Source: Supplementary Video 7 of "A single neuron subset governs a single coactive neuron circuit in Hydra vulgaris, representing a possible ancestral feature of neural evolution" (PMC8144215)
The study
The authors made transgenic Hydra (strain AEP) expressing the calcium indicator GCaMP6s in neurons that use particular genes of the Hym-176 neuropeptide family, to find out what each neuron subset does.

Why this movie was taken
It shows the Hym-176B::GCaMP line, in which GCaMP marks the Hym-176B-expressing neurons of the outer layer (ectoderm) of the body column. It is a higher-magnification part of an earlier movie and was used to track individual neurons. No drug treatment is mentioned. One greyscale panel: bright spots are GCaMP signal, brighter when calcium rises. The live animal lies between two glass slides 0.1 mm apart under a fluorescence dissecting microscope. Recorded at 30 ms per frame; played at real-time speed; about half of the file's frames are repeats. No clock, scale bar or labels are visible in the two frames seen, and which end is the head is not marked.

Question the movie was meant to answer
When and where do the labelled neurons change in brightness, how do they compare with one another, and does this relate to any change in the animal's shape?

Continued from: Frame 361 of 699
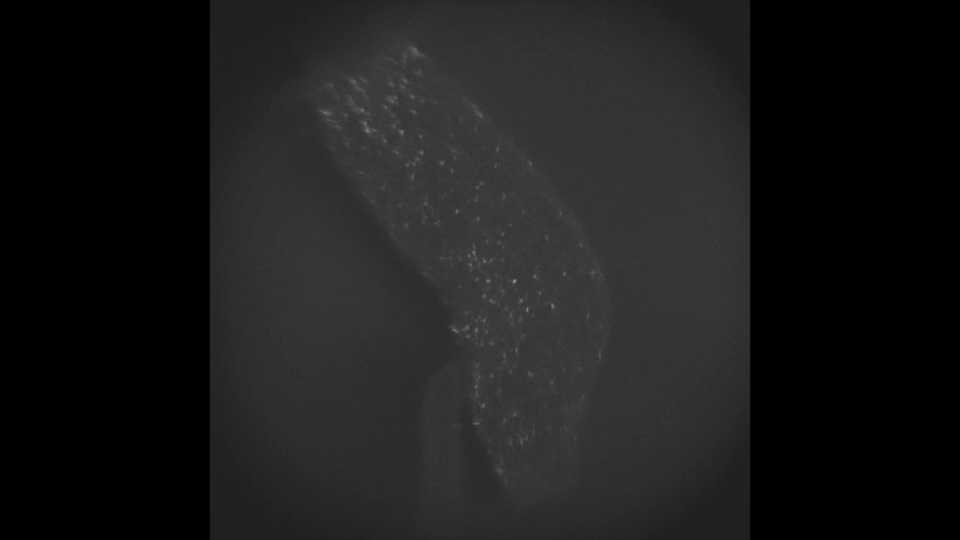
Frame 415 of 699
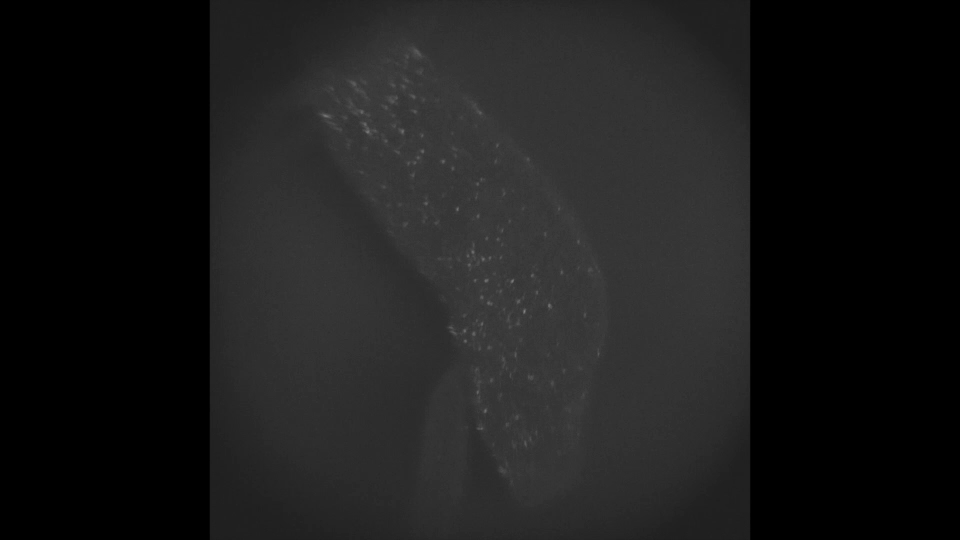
The Hym-176B neurons peak about 0.1 s into this interval and then come down from their third calcium pulse, with no fourth beginning within roughly 0.8 s. Cell bodies, fine processes and margin glow fade together in both halves, as expected from calcium clearance and GCaMP6s unbinding.

The pulse cuts off the lengthening. The column had been stretching at about 4% per second; within about a tenth of a second of the calcium rise its length levels off and then stays almost constant. This plateau hides opposite local movements. In the head-ward half, mid-column cells creep toward the end while the outermost neurons stay nearly still, so that half switches from slight stretching to compression of nearly 2%. In the foot-ward half, neurons near the tip move outward and the tip swings slightly sideways, so stretching continues there, but more slowly. Longitudinal muscle is probably being weakly activated all along the column and winning only in the head-ward half, though fluid redistribution could contribute. All three pulses have now been followed by this braking, which strengthens the link to firing without showing a whole-animal contraction.

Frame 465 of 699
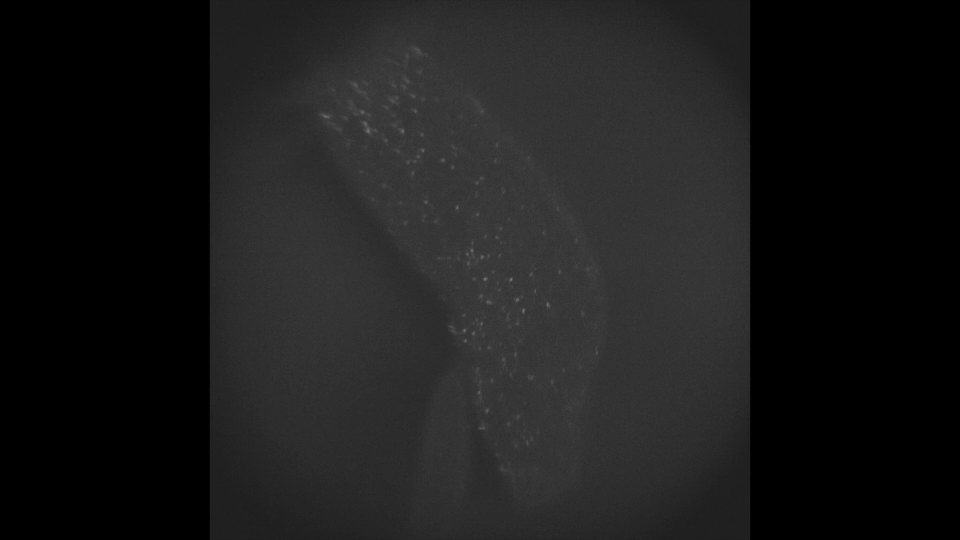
The Hym-176B neurons continue to recover from their third calcium pulse, and no fourth begins over roughly 0.75 s. Cell bodies, thin processes and cells along both margins fade gradually in both halves. This shared decline fits calcium clearance and GCaMP6s unbinding, although the softer margins suggest that slight defocus adds to it. Only about 1.6 s have passed since the third pulse began, less than either earlier gap, so this silence does not yet test the rhythm.

The uneven tissue response is weakening. Neurons at the head-ward end hold almost still while mid-column cells creep a little further toward them, so that half compresses by about another 1%. Near the tentacle-like extension, the outward reach has largely stopped. Longitudinal muscle may be holding weak residual tone, but movements this small could include tilting. The length of the column is nearly unchanged, so three pulses have braked its lengthening without producing a whole-animal contraction.

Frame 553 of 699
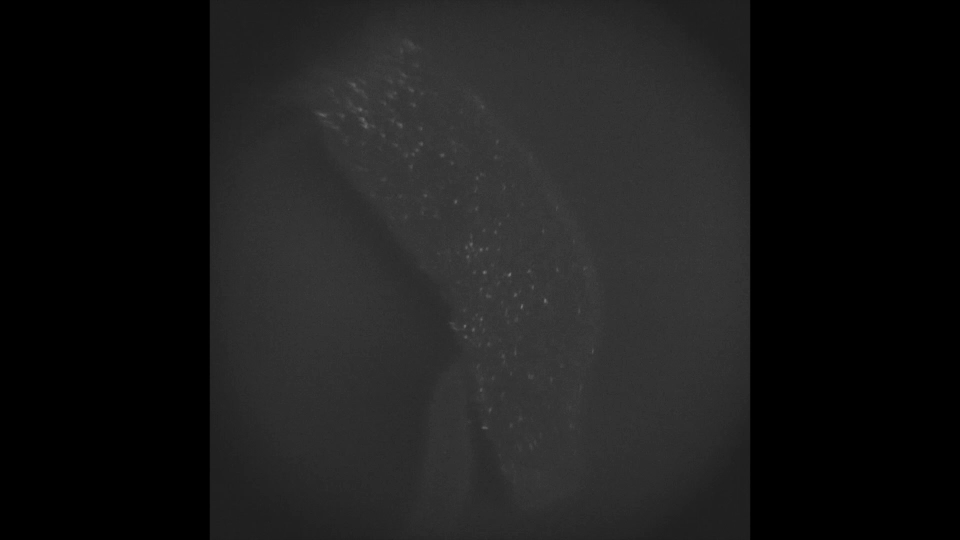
The column lengthens again over roughly 1.3 s while its Hym-176B neurons recover from the third pulse. Mid-column neurons and the whole far half shift together away from the tentacle-like extension, while cells near the adjacent tip edge slightly outward and that tip reaches further. Stretch is thus concentrated between the tip and mid-column; the far half is mostly carried along without regaining length. The outer bend moves inward, so the tissue thins as it extends, as expected if longitudinal muscle relaxes, probably while endodermal circular muscle squeezes. The earlier slight draw-in at the tip therefore did not grow into a contraction.

No cell body or group flashes. Threads, margin cells and small mid-column spots keep dimming in both halves, probably from calcium clearance plus mild defocus. About 2.9 s have passed since the third pulse began, slightly longer than either earlier gap, so any rhythm is irregular or slowing. Elongation has now resumed during quiet periods after both the second and third pulses, which hints at, but does not prove, an alternation between firing and lengthening.

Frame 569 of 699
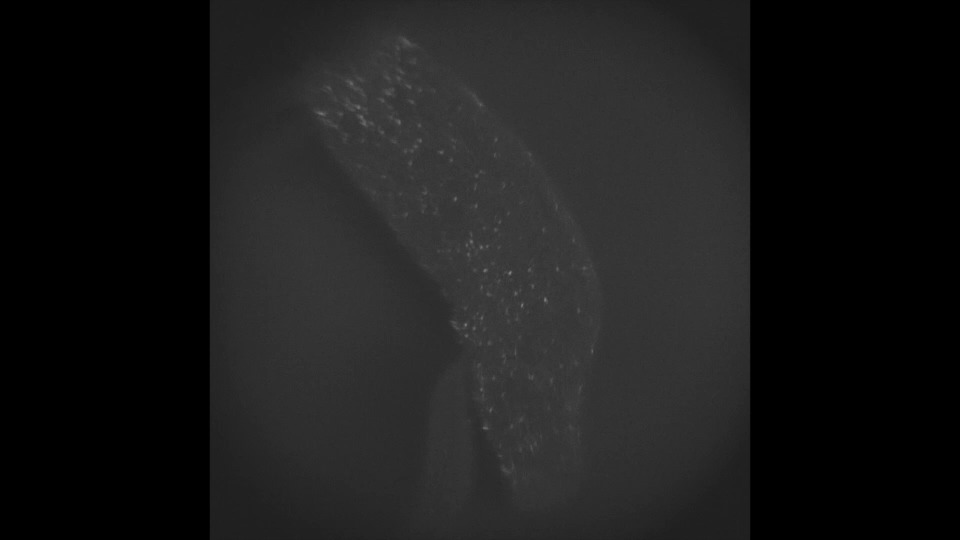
The Hym-176B neurons fire a fourth calcium pulse, about 3.1 s after the third began. They stay near baseline for most of this 0.24 s interval, then brighten throughout the column in its last two exposures, reaching about two thirds or more of the full rise. Cell bodies brighten everywhere, neurites sharpen in the dense head-ward group and in the sparse region beside it, both margins light up, and cells reappear along the edge of the tip near the tentacle-like extension. The foot-ward cells start slightly lower but rise almost in step, so no travelling front is visible, again fitting a coupled network, though a fast wave could be missed.

The gaps between pulses are now roughly 2.1, 2.7 and 3.1 s, so each has been longer than the last, which suggests slowing firing, although three intervals are few. The pulse arrives while the column is lengthening at nearly 5% per second, the fastest so far, with both halves stretching, and no shortening has followed yet.

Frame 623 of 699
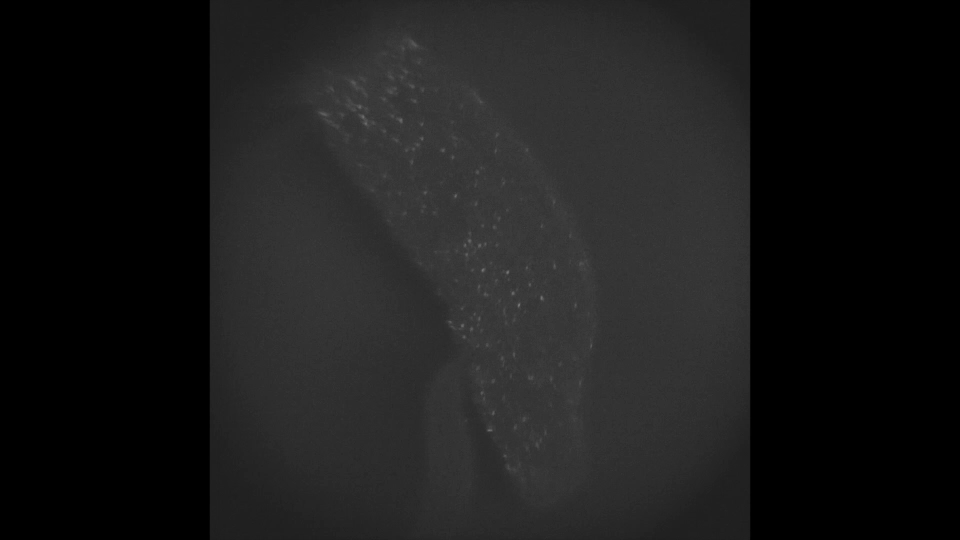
The Hym-176B neurons come down from their fourth calcium pulse, with no further discharge over roughly 0.8 s. Cell bodies, neurites and both margins stay bright for the first few tenths of a second, then fade together in both halves. This shape again fits a brief shared discharge followed by calcium clearance and GCaMP6s unbinding, with some defocus possible.

The tissue turns from lengthening to slight shortening. The column had been stretching at nearly 5% per second; within about 0.2 s of the calcium rise it begins to shorten slowly, losing a little under 1% by the end of the interval. The head-ward half does most of this, compressing by about 2% as mid-column cells creep toward its end, while the foot-ward half all but stops stretching. Cells near the foot-ward tip swing away from the tentacle-like extension, and the outer bend draws inward. All four pulses have now been followed by braking or reversal of elongation with compression in the head-ward half, which strengthens the link to firing, most simply through weak activation of longitudinal muscle. It is still not a whole-animal contraction.

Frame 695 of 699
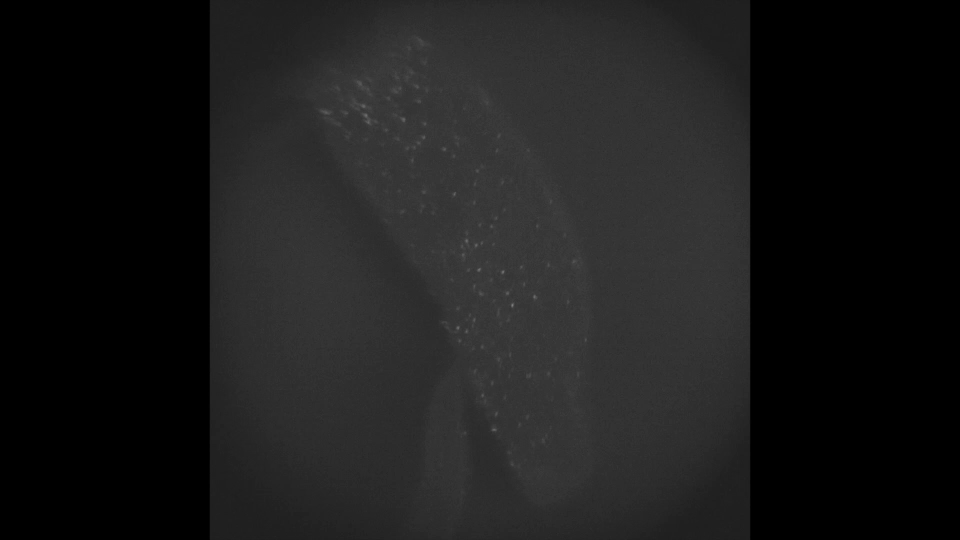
The Hym-176B neurons settle from their fourth calcium pulse, with no fifth discharge over roughly 1.1 s. Cell bodies, threads, small cells and margin glow fade together in both halves, as after earlier pulses. About 1.9 s have passed since the fourth pulse began, less than any earlier gap, so this silence does not yet test whether firing is slowing.

The column now straightens slightly and shortens by a little over 1%, nearly all of it in the head-ward half, instead of lengthening. Mid-column neurons move together toward the inner side of the bend, while cells at the head-ward end and near the opposite tip move the other way. Unequal longitudinal muscle tone on the two sides could do this, as could passive recoil or slight rolling between the slides.

Across the movie so far, the subset has fired in four synchronous pulses while the column was lengthening, and each pulse checked that lengthening. No whole-animal contraction has appeared, so its role in driving one remains untested here.

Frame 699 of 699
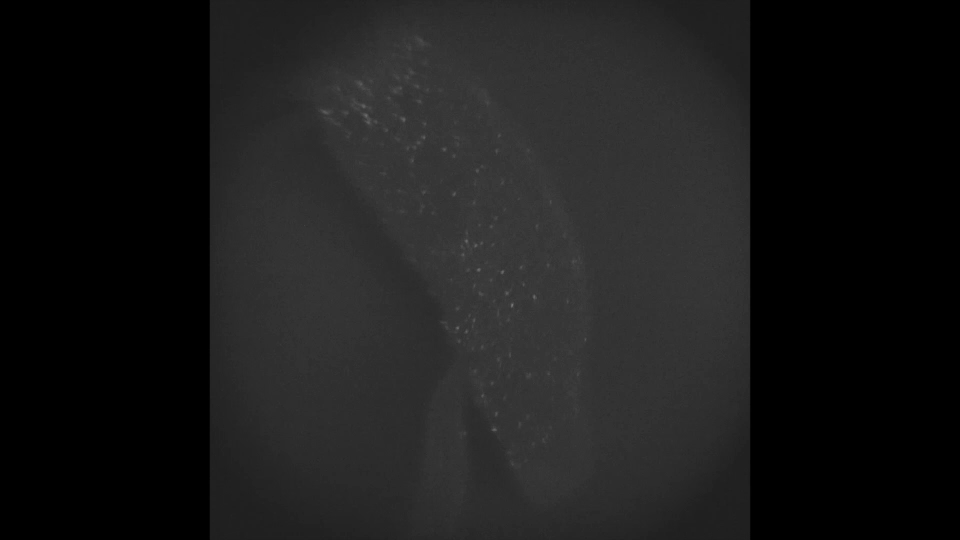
The Hym-176B neurons remain at baseline as the recording ends, about 2 s after the fourth pulse began. Over these last two exposures, cell bodies, threads and margins vary no more than they did from exposure to exposure beforehand. Earlier pulses brightened the whole population by roughly a tenth within their first exposure and kept climbing; nothing like that happens here, so no fifth pulse has begun.

The current silence is still shorter than any earlier gap, so it neither supports nor weakens my suggestion that firing is slowing. The neurons hold their positions and the column does not change length.

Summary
Hydra moves with a brainless nerve net acting on two muscle layers. Ectodermal fibres shorten the body, and endodermal circular fibres can help lengthen it. GCaMP reports calcium in the Hym-176B ectodermal neurons. Timing assumes 30 ms per exposure, about 15 ms per file frame; the movie legend's stated excerpt (4 s of a fourfold-speed movie) would make all times about one and a half times longer.

These neurons produced four calcium pulses, starting near 0.5, 2.7, 5.4 and 8.5 s. Each rose over 0.1–0.2 s along the whole column, brightened nearly every tracked cell body by a median of 26–31%, and half-faded in 0.6–0.8 s, as expected from brief shared firing followed by slow GCaMP6s decay. Coupling through circuit-specific gap junctions, reported for Hydra's nerve net (PMC10942621), could synchronise them.

Between pulses the column slowly lengthened, faster and faster before the third and fourth. After each pulse this lengthening was braked or reversed, with compression in the head-ward half. By the end the head-ward half was about 15% shorter, and the foot-ward half about 26% longer and roughly a tenth narrower, so the whole span had grown only about 3%. No whole-animal contraction occurs.

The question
The movie answers when and where well. The neurons brighten at frames 37, 179, 359 and 567, in cell bodies as well as neurites and along the margins. Head-ward and foot-ward groups rise within about one exposure of each other, with no consistent direction, so they act as one network, although a fast wave could be missed. No tracked cell flashed on its own. Cell bodies differ steadily in brightness, which more likely reflects expression or depth.

The link to shape is consistent but small. The rate of lengthening changed from about 2.0 to 0.5, 1.2 to −2.7, 4.0 to 0.1 and 4.9 to −1.6% per second across the four pulses, with the change following the calcium rise by 0.1–0.2 s. The head-ward half compressed after all four. Tilting remains possible, and causation is untested.

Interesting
First, the pulses act as brakes on elongation. Weak activation of longitudinal muscle by each discharge would explain the order and the delay. Confidence is moderate, with only four pulses; an alternative is that stretch itself triggers firing, since the column was lengthening before every pulse. Imaging neuronal and muscle calcium together, or optogenetically activating or silencing this subset, would separate these.

Second, one half compresses after pulses that the whole column shares, while the other can keep stretching. Neuromuscular coupling, muscle tone or fluid redistribution may vary along the body. Confidence is low to moderate. Muscle-calcium imaging in freely moving animals would help.

Third, the gaps lengthen from 2.1 to 2.7 to 3.1 s. In the wider recording from which this movie is taken, the same animal begins long and thin, then shortens and thickens as closely spaced pulses begin, and the pulses thin out as it re-extends. The four pulses here therefore look like the slowing tail of a contraction burst, which fits reports that Hym-176B marks neurons of the contraction-burst circuit (PMC10942621), rather than the rhythmic potentials that other work associates with elongation (PMC7452734). Confidence is moderate from one animal. Simultaneous electrical recording through whole bursts would test it.

